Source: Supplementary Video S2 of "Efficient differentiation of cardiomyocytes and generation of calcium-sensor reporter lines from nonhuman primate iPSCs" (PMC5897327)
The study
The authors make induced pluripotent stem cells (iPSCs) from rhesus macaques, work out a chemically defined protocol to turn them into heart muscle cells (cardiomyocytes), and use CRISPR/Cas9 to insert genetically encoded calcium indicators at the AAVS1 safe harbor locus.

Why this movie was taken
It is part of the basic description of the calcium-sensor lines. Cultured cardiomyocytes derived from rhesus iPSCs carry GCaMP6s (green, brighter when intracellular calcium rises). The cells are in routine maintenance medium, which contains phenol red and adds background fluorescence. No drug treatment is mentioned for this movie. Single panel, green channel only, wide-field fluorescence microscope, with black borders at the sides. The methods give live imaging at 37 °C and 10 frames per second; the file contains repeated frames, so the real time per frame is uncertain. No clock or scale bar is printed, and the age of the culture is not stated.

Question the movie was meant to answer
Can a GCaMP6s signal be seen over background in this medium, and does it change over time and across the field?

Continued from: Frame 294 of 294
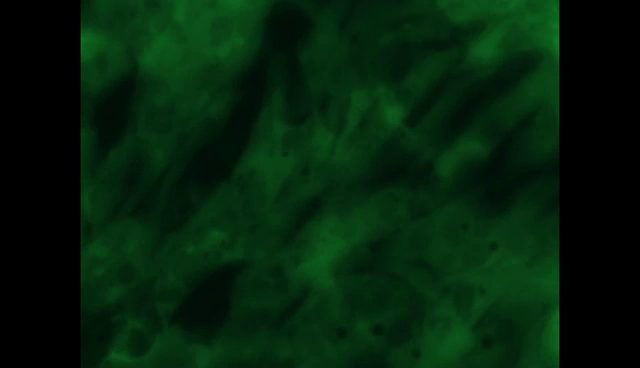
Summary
The macaque iPSC-derived cardiomyocytes form a coupled sheet that cycles calcium repeatedly, with no stimulation described. In cardiomyocytes generally, each action potential opens L-type channels, the entering calcium triggers ryanodine receptors, and SERCA and the exchanger then clear the cytosol; gap junctions spread the excitation. The sheet behaves as this predicts: GCaMP6s rises within about three frames, the sampling limit, falls over about twelve, and stays near its floor for only about three.

The movie opens at a peak, with a trough at frames 12 to 14. Fifteen further upstrokes follow, from frames 15–18 to 288, one every 19.4 frames with almost no variation. Every camera image is held for three frames, which explains the partial starts (54, 94, 132, 172, 210, 250, 288) and the apparent flat steps. At the stated 10 images per second, a beat would last about 0.65 s. The partial starts advance steadily and peaks dim gradually, so the clip is not looped.

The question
Yes for signal over background. GCaMP6s rises to about 1.5 to 2 times its trough level in the cells with every beat, while the dark gaps change by roughly 6 to 16%, probably scattered light. Lamp flicker or constant medium fluorescence would not produce this cell-dependent, asymmetric cycle.

Yes for change over time: fifteen upstrokes recur at a steady spacing.

Yes, with limits, for change across the field: all glowing cells brighten nearly together, but in every partial start the lower-left cells lead and the right side, especially the upper right, trails, by roughly 0.02 to 0.03 s. The right side also fades later, by about 0.03 to 0.05 s. This spread is shorter than one image and is resolved only by combining beats, so speed and origin remain uncertain. The movie does not give absolute calcium or exact signal over background, because it has no sensor-free control or calibration.

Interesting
First, the elongated cell right of centre glows late: it rises slightly after the central cells but falls about 0.06 to 0.08 s after them. Cells across the right side share this, so it is probably regional. The lag is reproducible, its cause is not known. Later excitation explains only part of it; longer action potentials, a larger calcium load or slower clearance could add the rest. Purified GCaMP6s releases calcium with a half-time near 0.35 s at 37 °C [PMC5138832], slow enough to dominate the fall everywhere. Faster imaging with a voltage dye and a quicker calcium indicator, then SERCA inhibition, could separate these.

Second, peaks dim by about 9% over the movie and troughs by about 12%. Sensor bleaching is likeliest; smaller calcium release, focus drift or fading background is possible. Varying the light dose, or comparing with a calcium-insensitive reporter, would test this.

Third, elongated dark areas lie roughly parallel to the glowing cells and hardly respond. They could be gaps, non-myocytes or myocytes that silenced the sensor, as happens at AAVS1 in human iPSC-derived cardiomyocytes [PMC7401084]. I am unsure which. Staining for troponin T, vimentin, GCaMP and nuclei would tell.

